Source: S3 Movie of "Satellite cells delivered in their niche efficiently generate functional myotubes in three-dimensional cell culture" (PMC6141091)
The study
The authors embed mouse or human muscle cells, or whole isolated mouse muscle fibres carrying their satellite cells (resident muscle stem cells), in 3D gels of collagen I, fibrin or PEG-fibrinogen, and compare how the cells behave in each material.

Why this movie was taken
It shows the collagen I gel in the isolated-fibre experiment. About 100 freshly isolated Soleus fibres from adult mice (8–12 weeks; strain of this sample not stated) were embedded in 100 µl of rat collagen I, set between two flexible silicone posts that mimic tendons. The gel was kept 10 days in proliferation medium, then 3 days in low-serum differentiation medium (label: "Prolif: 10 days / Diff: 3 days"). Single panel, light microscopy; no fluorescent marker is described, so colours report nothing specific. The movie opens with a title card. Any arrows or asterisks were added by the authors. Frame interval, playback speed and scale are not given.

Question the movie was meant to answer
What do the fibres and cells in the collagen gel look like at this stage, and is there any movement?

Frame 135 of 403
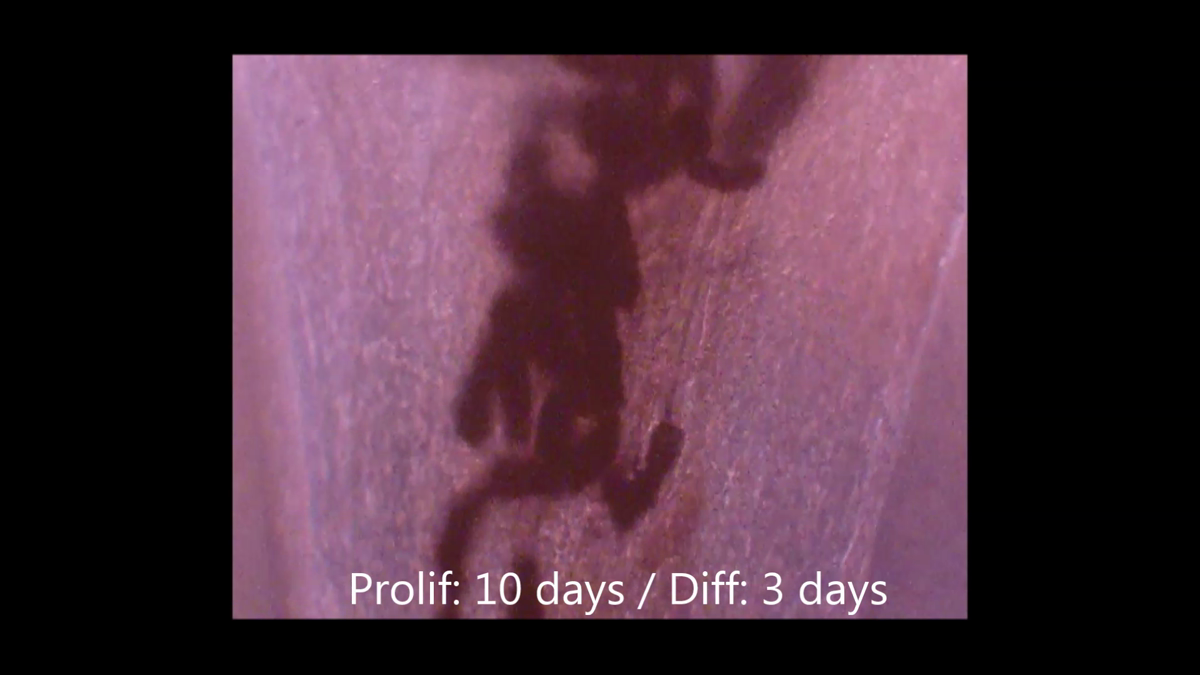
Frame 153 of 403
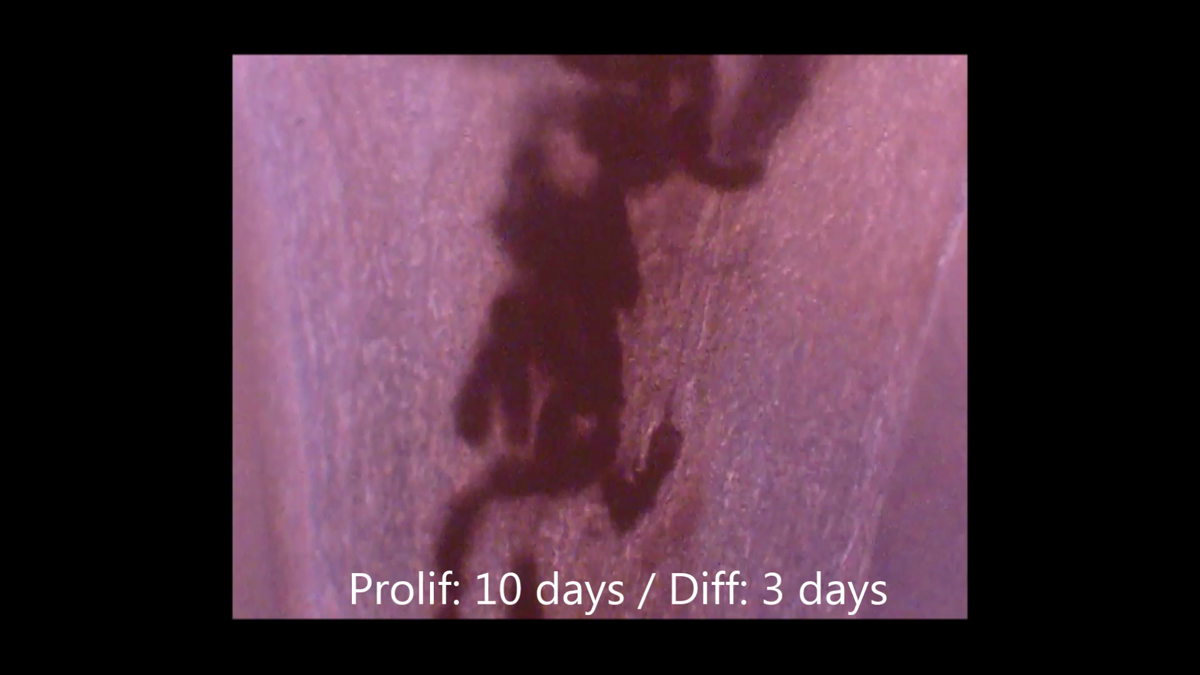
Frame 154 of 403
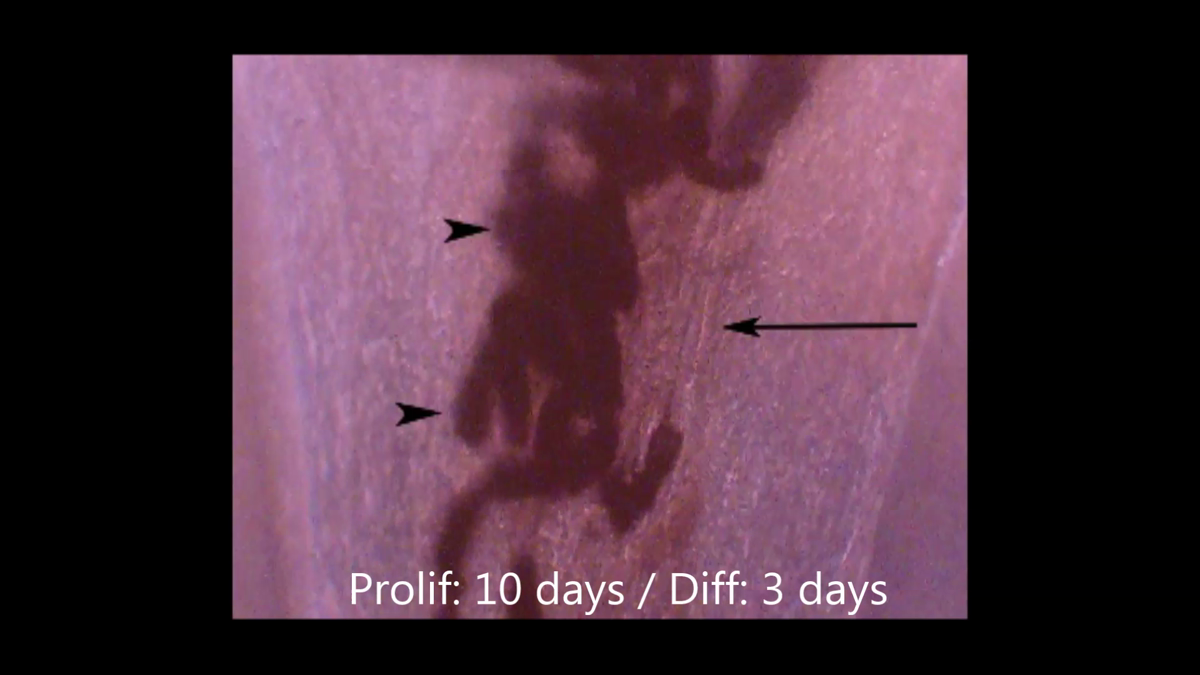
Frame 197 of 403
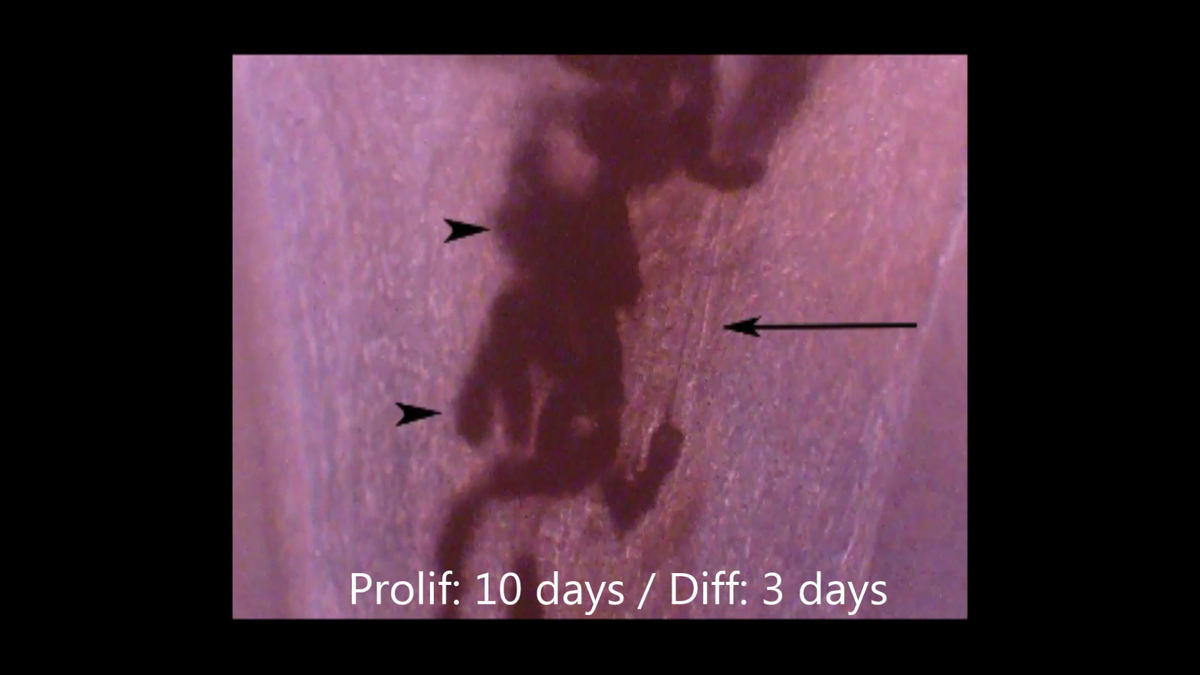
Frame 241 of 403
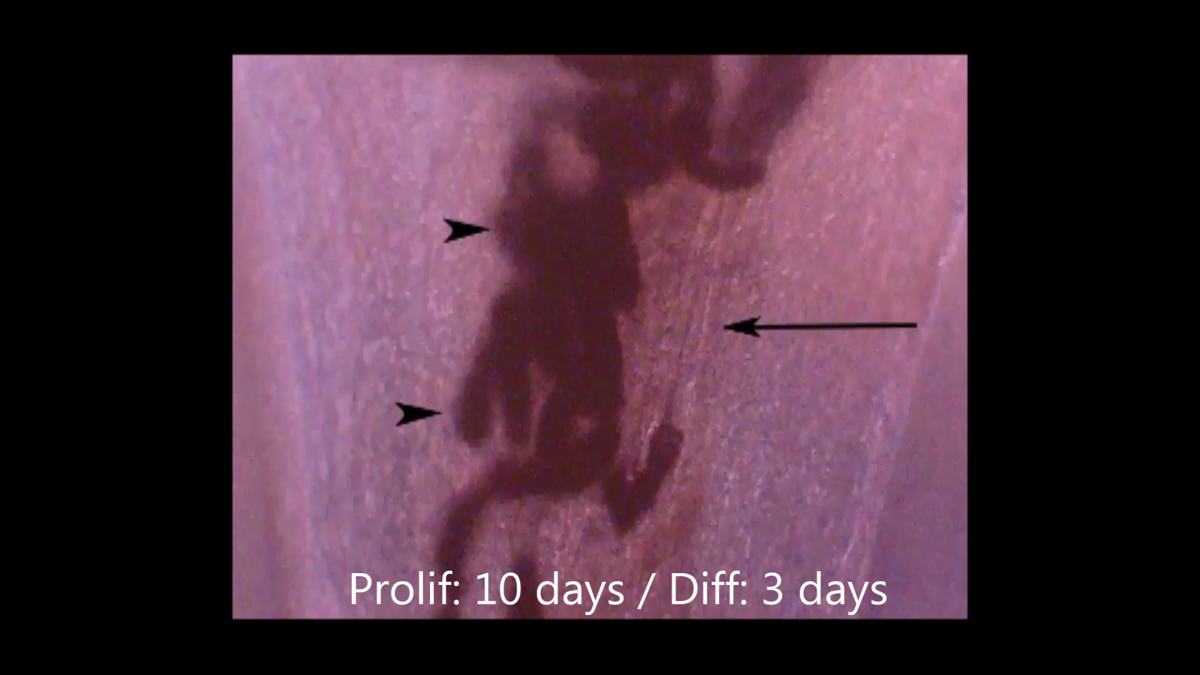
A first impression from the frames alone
A small muscle tract in collagen I twitches between two rigid, apparently passive fibre remnants. The full-rate notes record 23 brief pulls. In each, the two rod ends approach by about 1% of the gap and return, movement converges on the middle of the lines, and the rods are towed without shortening. The contact sheets are too sparse to show the twitches, but they do show the unchanged rods and the persistent lines. Known biology: a rise in two or three frames with slower relaxation fits sarcomeres driven by calcium release, and non-muscle actomyosin is far slower, provided playback is near real time. Inference: the rods serve as improvised tendons, and the stiff load keeps shortening small, so a nearly isometric cell could look almost inert by eye. Collagen has therefore not blocked working muscle outright.

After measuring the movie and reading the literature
New muscle cells in collagen gel twitch weakly
In one collagen gel, the strip that the authors mark with an arrow pulls in by under one percent about twenty times and drags a stiff dead-looking fibre stub; the authors already describe this as spontaneous contraction of newly formed muscle cells.

What cannot be tested comes first: this movie has no clock, no calcium signal and no muscle marker, so the cause of the motion is inferred. The counts below come from one gel.

The gel holds a clump of dark, shrunken fibre remnants and, beside it, faint straight lines between a hooked remnant and a blunt-ended one. The first reader proposed a small muscle tract twitching between two passive rods.

The motion is real. The gap between the rods closes 22 times, about 0.8% at the peak, with no opening excursion of that size. In 21 events that could be averaged, it shortens in 19, and by more than equal lines in left and right gel in 18 and 19. Gel below the hook stretches in 19 of 21, while the median length of the hook arm and capped rod is unchanged within about 0.1 pixel. The hook is therefore towed. Single events are too noisy to exclude a little rod shortening.

The tidy two-rod bridge is not upheld. The upper half of the lines shortens more than the lower in 18 of 21. Compression just to the right of the lines is at least as strong as on them. Relative to distant gel the cap barely moves, and both ends converge in only 10 of 21. The whole field moves, always the same way, in 17 of 21 events, and four field-wide jerks come with no closure. More than one myotube, at unknown depths, probably pulls.

Brief one-directional pulls in a gel seeded with muscle stem cells are best read as myotube contraction, and this is the authors' own statement. Their caption assigns arrows to spontaneously contracting myotubes, and the arrow is on these lines. They add that collagen gels move less than fibrin gels. In Fig 5M, a different collagen gel, a row of stained muscle nuclei runs between dark remnants. Coherent motion is strong in S4 and S5 and weak in S2, though that statistic alone does not identify twitches. Spontaneous contraction in collagen-based muscle is also known elsewhere.

Left as new is a small mechanical detail: a dead fibre stub is carried by living neighbours. Whether such stubs work as tendons, or whether load explains the small movement, would need force or stiffness measurements and cutting a stub free. Weak contraction would look the same here. This is a measured version of a published observation, of low interest.

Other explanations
1. Several myotubes at different depths, including some out of view, not just the lines (about 60%, compatible with the main reading). For: broad focus to the right, four field-wide jerks without closure, field motion in 17 of 21 closures. Against: nothing decisive; the authors' arrow favours the lines.
2. Gap closure as passive gel strain from a stronger contraction outside the field (about 8%). For: field motion in 17 of 21, constant direction. Against: gap shortens more than control gel in 18-19 of 21; four field-wide jerks leave the gap unchanged.
3. Camera or stage jitter, compression (under 3% as whole cause). Against: zero opening excursions and differential strain.
4. A contracting opaque remnant (about 5%). For: the clump is too dark to track and onset order is not resolvable at 1-3 frames. Against: tracked rods keep their median length.
5. Fibroblast contraction (about 4%). Against: recoil within 2-3 frames, valid only if playback is near real time.
6. 'Improvised tendons' and near-isometric load: cannot tell. No force or stiffness; a weak cell would look alike.

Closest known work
Nearest: PMC6141091 (source, opened): same gel, same arrowed structure, same conclusion. New here: only the counts, the small size, and the median unchanged length of a towed remnant.
PMC10873406 (opened): C2C12 in collagen/Matrigel on posts, spontaneous contraction in some tissues from day 3 of differentiation; no fibre remnants.
PMC9956229 (opened): chicken myotubes in collagen micro-channels contract autonomously.
PMC7411013 (opened): C2C12 myotubes on gelatin contract spontaneously, tracked by points.
PMC10427763 (abstract only): contractility by image velocimetry with optogenetic pacing.
Searches for myotubes anchored to hypercontracted parent fibres gave no direct match; titles and abstracts only.

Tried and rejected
Looped footage: rejected. Jitter as sole cause: rejected. Equal approach of both rods and convergence on the middle: not upheld relative to distant gel. Contraction confined to the visible lines: not upheld. Regular rhythm: rejected. Control lines over the dark featureless clump were noisy by about 8 px and not used. Strain below y 500 is contaminated by caption text. Absolute speed and onset order: not obtainable. A first S5 test was inconclusive; a coherence test found structured motion there but its asymmetry did not separate contracting from non-contracting movies.

